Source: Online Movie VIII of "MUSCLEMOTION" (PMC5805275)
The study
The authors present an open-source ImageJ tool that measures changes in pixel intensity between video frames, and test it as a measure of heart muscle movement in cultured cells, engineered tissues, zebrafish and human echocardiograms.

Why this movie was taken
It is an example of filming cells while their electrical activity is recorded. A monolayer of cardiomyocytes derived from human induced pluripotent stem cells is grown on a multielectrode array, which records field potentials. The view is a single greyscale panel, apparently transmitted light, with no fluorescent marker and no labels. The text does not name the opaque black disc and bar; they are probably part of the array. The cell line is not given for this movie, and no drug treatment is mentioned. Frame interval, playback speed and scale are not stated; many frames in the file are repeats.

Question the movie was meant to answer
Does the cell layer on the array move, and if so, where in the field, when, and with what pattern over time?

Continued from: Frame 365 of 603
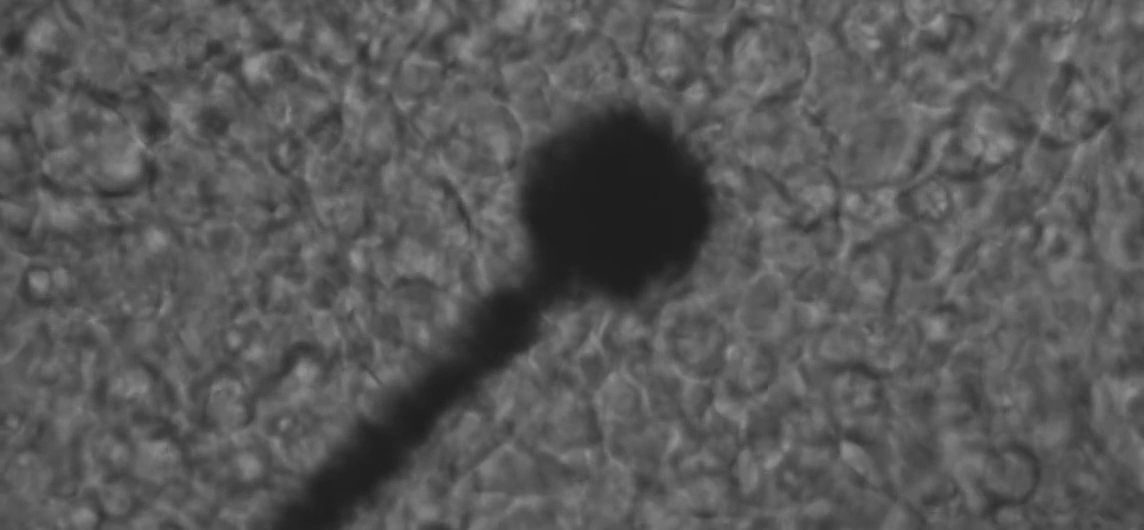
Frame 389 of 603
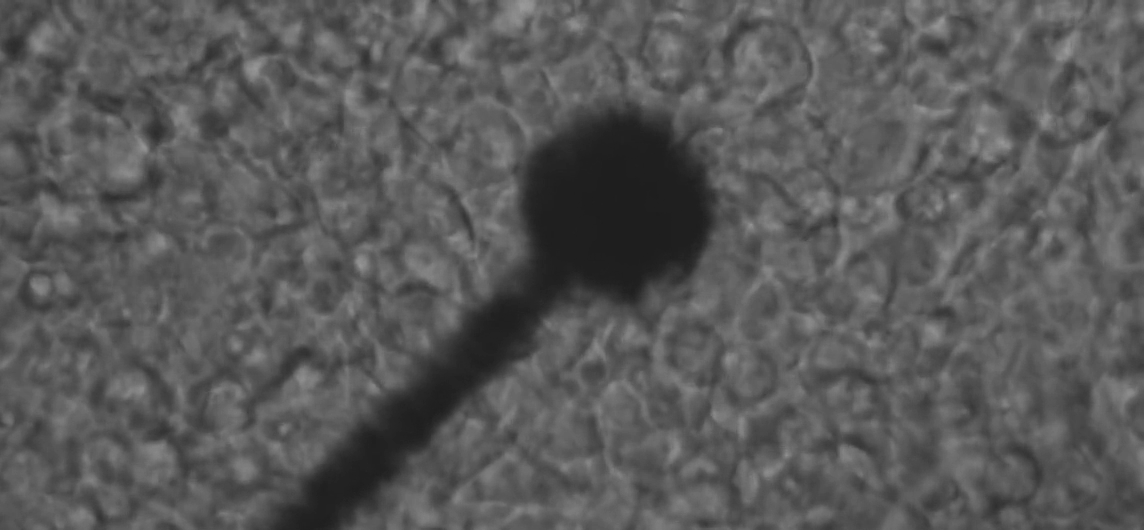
The cardiomyocyte sheet carries its fifth beat from shortening through a plateau to nearly complete recoil within this interval. Cells below the electrode creep on to about a sixth to a fifth of a cell width, then slide back to their resting place in the last few file frames. Across the lead, the large cell, the bright pair and a spot between them first move on with the sheet, then drift together about a tenth of a cell width toward the lead, then nearly return while the disc stays put. Because several neighbours move together, they are probably being pulled through their junctions and then recoiling.

Other changes mark the same turn. The cell up and to the right of the electrode is smooth and round through the contraction and regains its texture only at the end, as the lead's neck loses its notch. Yet the dark spot below the electrode stays deep after its neighbours have returned, the left part of the large cell's lower border has faded, and a curved cell outline emerges beside it. Shape therefore recovers more slowly than position, probably because calcium clearance and elastic recoil finish at different times locally; a focus change could exaggerate this.

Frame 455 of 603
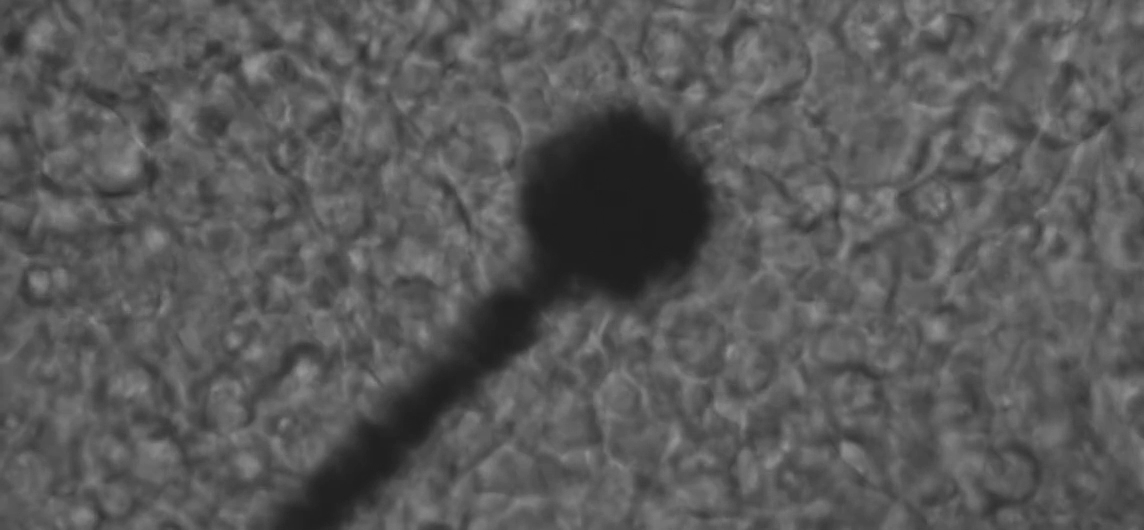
The cardiomyocyte sheet finishes its fifth beat, rests, and starts a sixth. The cells stay almost still for most of the interval, the dark spot below the electrode persisting faintly, and then move abruptly just before the end. Several neighbours below the disc shift toward it together by about an eighth of a cell width and largely keep their shapes, while a dark slit in a cell farther from the disc disappears. Across the lead, cells are carried the same way by about half as much, the bright pair's dark rim weakens and the large cell's lower border darkens again. These patches are therefore probably carried by tension from adjoining tissue as much as by their own shortening.

Six onsets, about 84–93 file frames apart, fit steady pacemaking. In hiPSC-cardiomyocytes generally, coupled membrane and calcium clocks drive automaticity (PMC13466060): inward "funny" current and spontaneous calcium release slowly depolarise resting cells to threshold, which could set this pause. The sudden start fits rapid calcium release, although the unknown frame interval prevents measuring it, and excitation itself remains unseen.

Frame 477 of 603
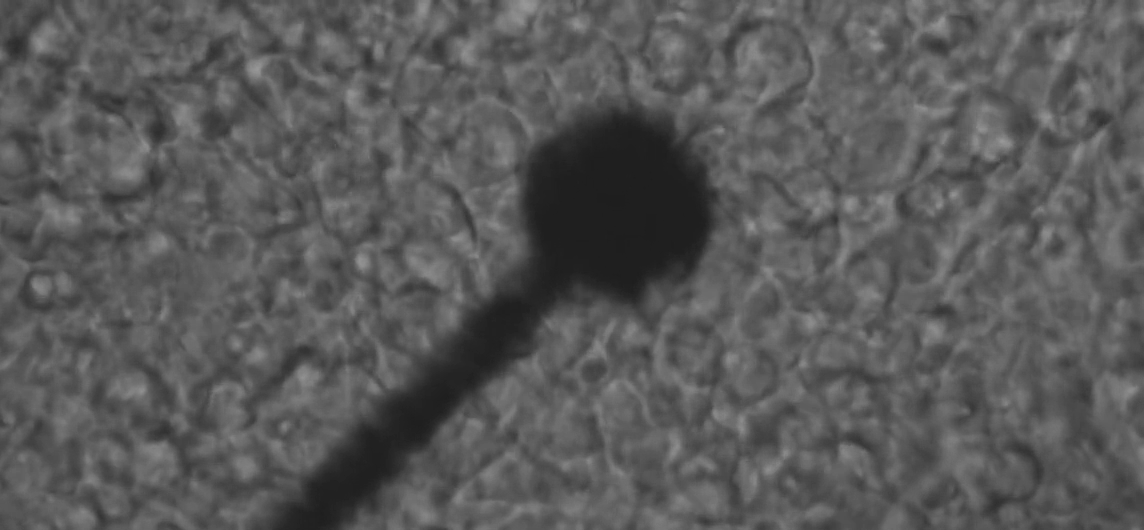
The cardiomyocyte sheet carries its sixth beat from late shortening through most of its recoil. Cells below the electrode creep further toward it, then return nearly all the way. Across the lead, the large cell, the bright pair and the spot between them follow the same looped path as in the fifth beat: they move on with the sheet, drift about a tenth of a cell width toward the lead, then turn back more than halfway near the end while the disc stays put. This repeat makes junctional pull followed by recoil more convincing than chance drift.

The turn is not quite simultaneous. Cells below the disc and the bright pair are almost home by the end, while those above the disc still keep about two thirds of their displacement; the smooth, round cell up and to the right of the electrode is just regaining its texture, and the lead's neck loses its notch. Tension probably falls first in one part of the sheet, leaving the later part to pull briefly unopposed, although a focus change could alter the outlines. The left part of the large cell's lower border has faded and the dark spot below the electrode is still deep, so tissue shape again lags position, perhaps through slower local recoil.

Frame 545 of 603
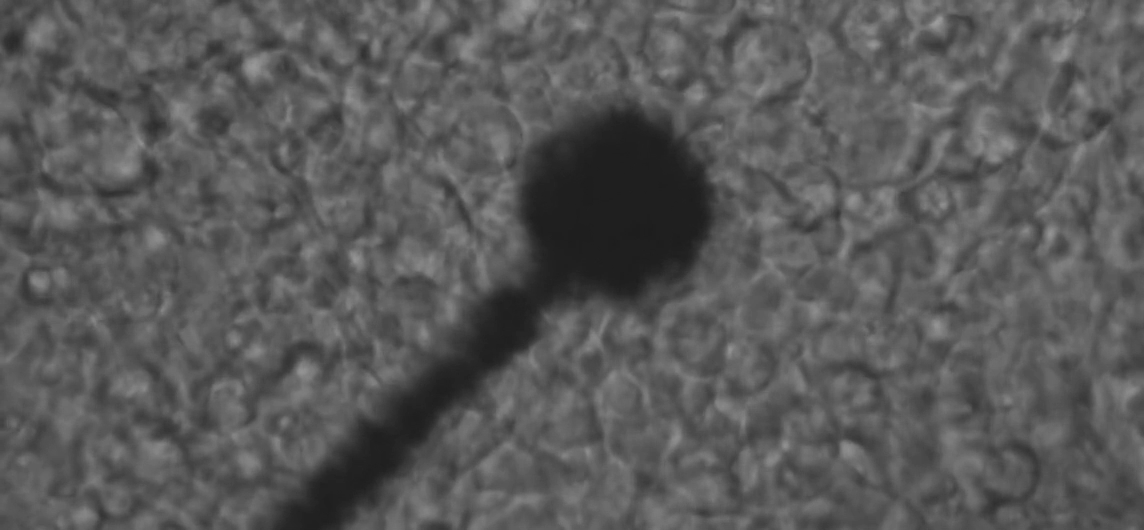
The cardiomyocyte sheet completes its sixth beat, rests, and abruptly begins a seventh. The remaining recoil comes early: cells across the lead and above the disc slide back into place, and below the electrode a smooth cell beside a larger round one regains internal texture. The layer then holds nearly still, the dark spot persisting faintly, until just before the interval ends. The round cell and its neighbours are then pulled together toward the disc by about a seventh to a sixth of a cell width. At the same onset, creases return beyond the electrode, and across the lead the cells are carried the same way, the bright pair starts to close up and the large cell's lower border darkens.

With no weakening or accumulated distortion across the completed beats, the sheet probably resets fully each time: SERCA pumps refill calcium stores, while titin and stretched junctions restore cell length. Each completed contraction has lasted about 24 file frames at half height, while the spacing has ranged over roughly 84–93. That combination fits a slightly variable pacemaker driving a stereotyped contraction, and the varying spacing argues against one looped beat. Excitation remains unseen.

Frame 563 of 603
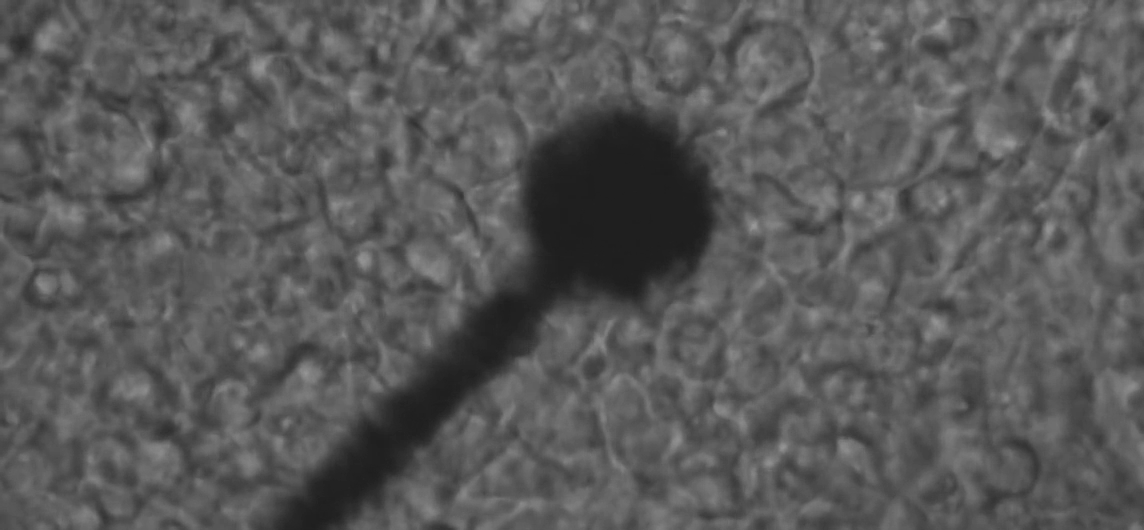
The cardiomyocyte sheet carries its seventh beat from the abrupt onset through a plateau and into recoil. Cells below the electrode creep a little further toward it, then return about a third to a half of the way by the end. Across the lead, the large cell, the bright pair and the spot between them do not wait: they continue away from the lead with the rest of the sheet, reaching about an eighth of a cell width. Then they swing toward the lead by about as much again, and by the end this has just begun to reverse. The lead's neck is losing its notch, as it did at the turn of the sixth beat, while the cell beyond the electrode is still round.

The looped path suggests a tug-of-war: the cells across the lead are dragged one way while the whole sheet shortens, and another way once tension falls in part of it. The swing toward the lead coincides with the start of recoil below the disc, so it probably belongs to early relaxation rather than to late shortening. Local shape remains altered as the dark spot below the electrode deepens, the oval cell beside the lead sharpens and the left part of the large cell's lower border fades, although a focus change could contribute.

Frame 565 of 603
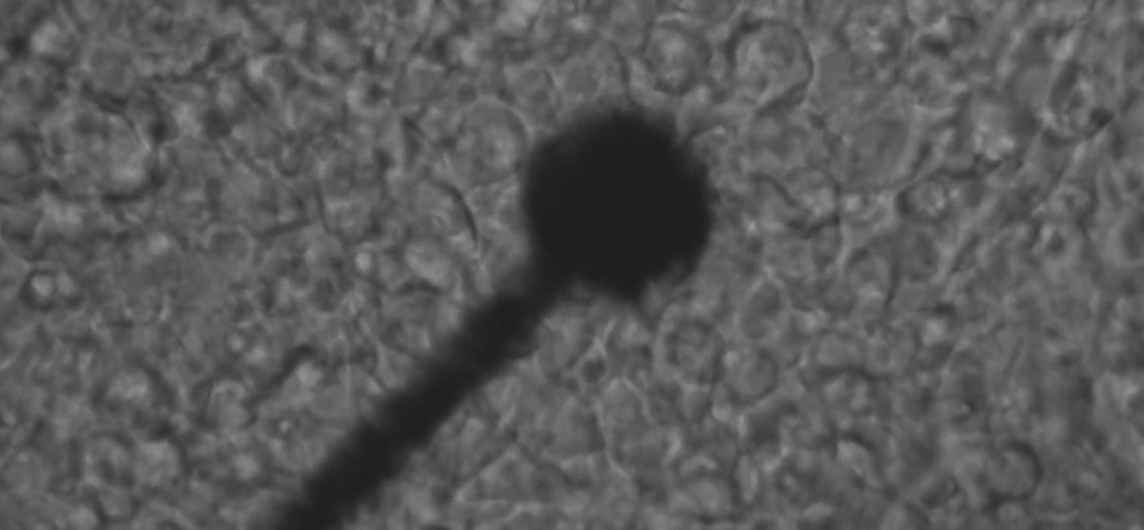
The cardiomyocyte sheet is in the fastest part of its recoil, with about a third of the return of cells below the electrode completed between successive views. Below and to the right of the disc, cells slide away from it by about a twentieth of a cell width or slightly more, opposite to their pull at onset. A smooth cell beside the larger round one gains a crisp, rounded outline, and the smooth cell up and to the right of the electrode begins to regain texture. Across the lead, the large cell and the bright pair swing back away from it, so both sides are now recovering together.

This probably marks tension collapsing as calcium falls and cross-bridges detach, letting stretched junctions and titin pull the cells back. The step is about as fast as the onset, as it has been in the earlier beats, so relaxation here is an active release followed by elastic recoil rather than a slow drift. The dark spot below the electrode persists, so local shape has not fully reset.

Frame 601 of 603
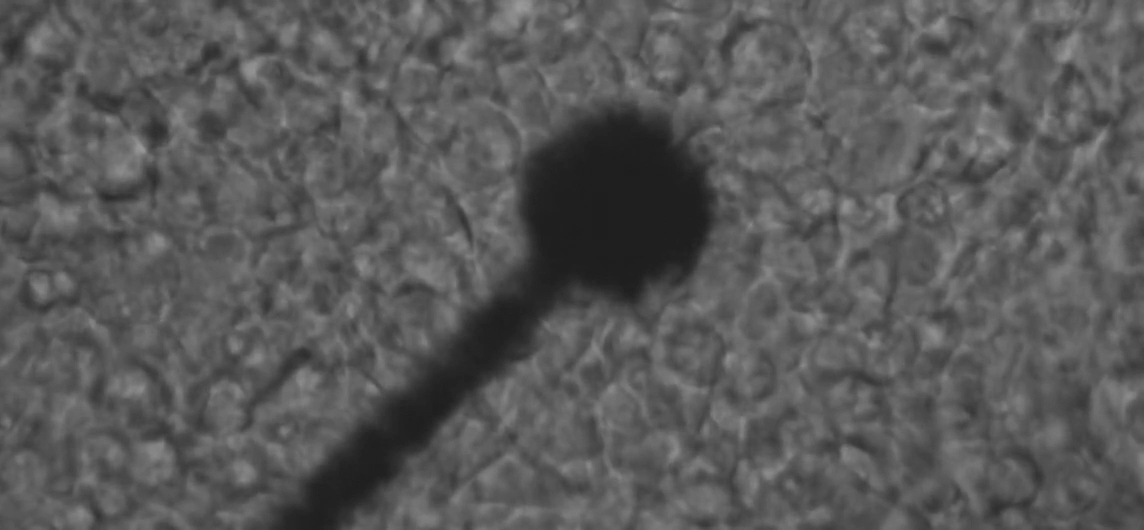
The cardiomyocyte sheet completes its seventh relaxation and settles into rest, with no eighth onset by this point. Most of the remaining recovery comes early. Across the lead, cells slide the last few percent of a cell width back, neighbouring outlines are redrawn and the bright pair's dark rim softens, then these cells hold nearly still. Cells above and beyond the disc finish slightly later, and the dark-rimmed round cell loses contrast more gradually still. The dark spot below the disc weakens but does not vanish, as in earlier rests, so in its faint form it belongs to the resting shape of these cells.

Recovery therefore has a quick step, probably as cross-bridges detach, and a smaller, slower tail. In a comparable hiPSC-cardiomyocyte sheet, fast and slow relaxation phases were attributed to calcium uptake by SERCA and extrusion by sodium-calcium exchange (PMC7511828); viscoelastic recoil or a slight focus change could also contribute here. The absence of another beat fits the earlier 84–93-frame spacing, since the last onset was only about 60 frames ago. This quiet is probably diastole, not failure of pacemaking, though without the field potential, electrical silence cannot be confirmed.

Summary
The cardiomyocyte sheet behaves as a coupled, beating tissue. Probably, pacemaking cells trigger action potentials, gap junctions spread them, calcium lets myosin shorten each cell, and its removal permits recoil. Only the mechanical part is visible here.

Seven beats appear, starting at about frames 7, 95, 179, 269, 361, 451 and 540, roughly 84–93 file frames apart. Each begins with nearly the whole field shifting the same way within a few file frames while the electrode stays put. Displacement then creeps to a plateau (near frames 25, 113, 197, 287, 380, 470 and 559), and recoil follows, about as fast as the onset. A smaller tail leads into near-stillness, probably diastole. At half height each contraction lasts about 24 file frames, almost identical every time, although the spacing varies. By frame 601 cells are back in their resting positions, without weakening or accumulated distortion.

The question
Largely answered. The layer moves almost everywhere in view, but unevenly: cells below the disc travel farthest, up to about a fifth of a cell width toward it; cells across the lead move the same way by about an eighth, then swing toward the lead before returning; those up and to the right of the disc move least. Comparing frames 1 and 601 (rest) with 99 and 275 (onset), 25 and 113 (plateau) and 477 (recoil) shows this. Average shortening across the field is only about 1–2%, so much of the movement is probably drag by tissue farther out. The pattern is abrupt onset, plateau, quick recoil, slow tail and rest, repeated seven times; varying intervals argue against one looped beat. Real time and beat rate cannot be read. Focus change may add to outline changes. Without field potentials, excitation–contraction coupling is untested.

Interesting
1. In all seven beats, cells across the lead follow a loop: away from it, then toward it as cells below the disc begin to recoil, then back. This could be a tug-of-war between regions that relax at different times. The path is certain, the cause is not; test with traction-force microscopy and local junction cutting.

2. Recoil is staggered: cells below the disc and the bright pair recover a few file frames before those above and beyond it, and a spot below the disc stays dark after its neighbours have returned. In another hiPSC-cardiomyocyte sheet, excitation crossed at about 0.2 m/s and contraction began at several sites (PMC7511828), so local differences in thickness, anchorage or contraction duration are likelier than conduction delay. Moderate confidence; test with single-cell calcium and voltage imaging, then sarcomere staining.

3. Recovery has a quick step and a slow tail in every beat (for example frames 559–601), perhaps SERCA uptake followed by sodium-calcium exchange, as proposed for such sheets (PMC7511828), or viscoelastic recoil. The two phases are clear, their cause is not; test with original-rate video, simultaneous calcium imaging, and partial SERCA or exchanger inhibition.

